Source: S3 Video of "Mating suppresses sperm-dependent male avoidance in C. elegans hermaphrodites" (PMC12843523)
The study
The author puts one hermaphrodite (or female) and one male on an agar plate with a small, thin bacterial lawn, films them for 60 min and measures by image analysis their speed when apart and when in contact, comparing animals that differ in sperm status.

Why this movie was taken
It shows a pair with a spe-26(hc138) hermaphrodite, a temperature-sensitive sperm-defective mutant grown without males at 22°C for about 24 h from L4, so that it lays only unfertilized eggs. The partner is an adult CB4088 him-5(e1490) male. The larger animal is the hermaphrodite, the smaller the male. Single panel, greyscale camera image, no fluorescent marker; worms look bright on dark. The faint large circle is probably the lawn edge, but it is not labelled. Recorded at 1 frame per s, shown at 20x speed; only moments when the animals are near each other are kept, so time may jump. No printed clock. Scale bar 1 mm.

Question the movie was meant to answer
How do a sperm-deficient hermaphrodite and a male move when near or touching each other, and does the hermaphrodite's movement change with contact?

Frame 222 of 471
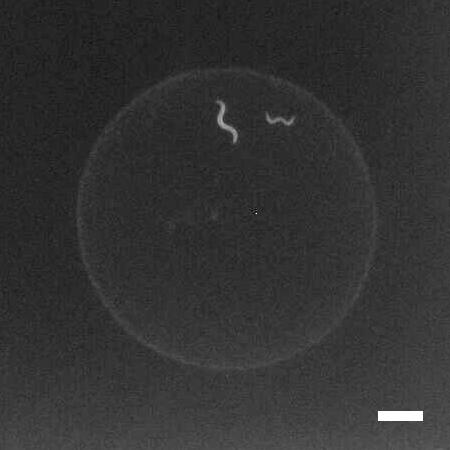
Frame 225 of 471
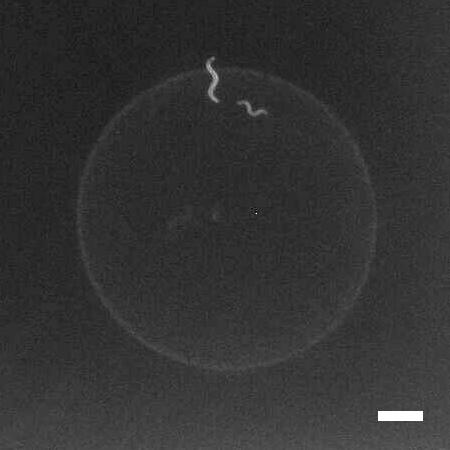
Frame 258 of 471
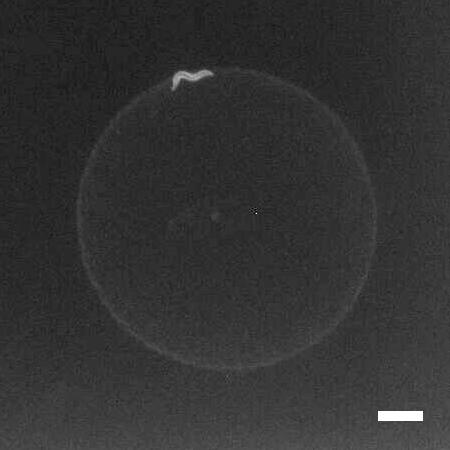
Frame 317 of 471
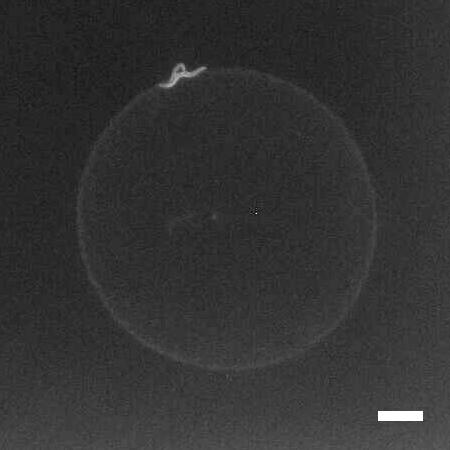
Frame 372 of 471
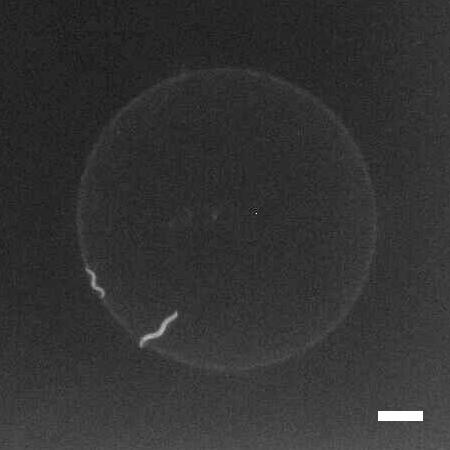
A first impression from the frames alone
Her near-arrest coincides with a steady loop in the male's body. Seen: the pair shuttles for about 80 s. A loop then rises beside her mid-body and keeps nearly the same shape from about frame 309 to 357, the period when the pair is almost still. When the loop opens, she starts moving again. Inference: the loop may mark his tail locking at the vulva, so her stillness would follow vulval engagement rather than general body touch. The order of cause is open: her stillness could equally let his posture become steady. Such a loop is not obvious in the second contact, where she was also nearly still, so it is not required for arrest.

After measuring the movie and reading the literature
A mating worm pair freezes under male's loop
In one of three long still contacts in one film, a sperm-deficient worm stayed almost in place for about 47 seconds while the male's body stood out in a loop beside the middle of her body, and she left one to two seconds after the loop came open.

Two tests the idea needs could not be met: the male's head and tail cannot be told apart here, and vulva and spicules are not resolved. A third, whether the loop comes before the stop, gave no clear lead.

What is seen is one bout. Frames 219-371 have no splice. The pair meets at frame 228 and shuttles for about 80 s at 55-75 um/s. At 310-311 it stops sharply, and for 47 s its centre moves at 8 um/s. Throughout, part of the male's body stands out as a closed loop. Its place hardly changes, but its opening nearly triples, so 'the same shape' is only partly right. Her front end keeps swinging, more slowly.

A small bulge is visible earlier, from about 294, while they are still moving. I first took it as a sign that he was fixed on her before she stopped. It is not: it stays put on the agar while its place along her body shifts, and it depends on the threshold. Only from 310 does it settle, near 0.48 of her length, and that is when she stops. If she stops for any reason, a loop fixed on the agar becomes fixed on her too, so the start says little about cause. The stop at mid-body does fit the vulva.

The end is clearer. The loop opens at 358, her front-end change follows at 359-360, and she is gone by 362. At one frame per second I cannot say whether he let go or she pulled free.

The loop is not needed for stillness: it is present in 1 of 3 long still contacts. At the end of another, she leaves with him still touching and no release seen first. None of eight contacts in the two wild-type-hermaphrodite movies shows it, and there is no second movie of the mutant.

The paper reports slowing of this mutant on contact as averages (Figs 1, 2 and 4) and of females of two other species (Fig 3). It does not divide contact by mating step. PMC3499252 already describes mates moving during insertion attempts and males losing the vulva. I judge this an ordinary copulation attempt with a receptive mate. General slowing explains the stop at least as well as vulval docking. A useful check would be to sort many contacts from such recordings, filmed closer, by where the male's tail rests and ask whether her speed depends on it.

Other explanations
Causes of the stop, as exclusive shares: 1. General receptive slowing or her own pause, which lets him hold a steady posture: about 45%. For: 2 of 3 still contacts have no loop; the settled loop starts with, not before, the stop; the paper's average slowing. Against: departure follows release within 2 s, in this one bout. 2. Vulval docking as a cue that stops her: about 20% (above). 3. Mechanical tethering by a clamped or inserted male: about 15%. For: centre fixed while her front end swings. Against: part of his body is slack. 4. Unresolved or joint, such as lawn edge or chance timing: about 20%. Separate questions: the fixed end could be his head (not excluded; after release he coils from the other end, a check, which could be tail or head). At the end she may have pulled him off instead of him letting go (slight straightening at 358 by eye, not raised in the patch measure). Artefact: under 3%, since the loop is resolved for 48 frames and opens into a visible free tip.

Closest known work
Nearest opened: PMC3499252: with moving hermaphrodites, most mates of dop-2;dop-3 males 'would abruptly move during spicule insertion attempts', displacing the male, unlike wild-type matings. Same: mate movement during vulval contact and loss of position. Differs: male mutant, no loop, no speed trace. PMC12843523 (source, opened): same slowing, averaged over contacts. PMC10837012 (opened): bent and clamping male postures in prodding, but paralysed mates. PMC3789810 (opened): sensory control of hermaphrodite resistance, scored by outcome. PMC4103683 (opened): post-coital male lethargy. PMC7255866: abstract only. Garcia et al. 2007, PMC1855125: could not be opened; I recall it reports females becoming immobile at vulval contact, a lead only. Kleemann and Basolo 2007 not opened. Left as new: only the timing of one looped posture against one stop in one spe-26 contact.

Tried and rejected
Splice or repeated frames as the cause: rejected. My own earlier reading that the loop precedes the stop by 10-16 s: withdrawn, because the early bulge depends on threshold and is fixed on the agar while she slides past it. Male polarity from brightness: failed, held-out accuracy 0.50-0.86; P(left end is front) 0.49, 0.19, 0.42. Locating his end in the loop-free contacts from the doubled-width zone: too noisy. Threshold 75 for holes: gives false loops in contacts 2 and 5; threshold 60 also gives scattered holes there, so 45 is used for the loop itself. First crops missed the loop because sheet coordinates are rescaled. S2 has a brief quiet spell near frame 60 without a loop, again against a need for it.

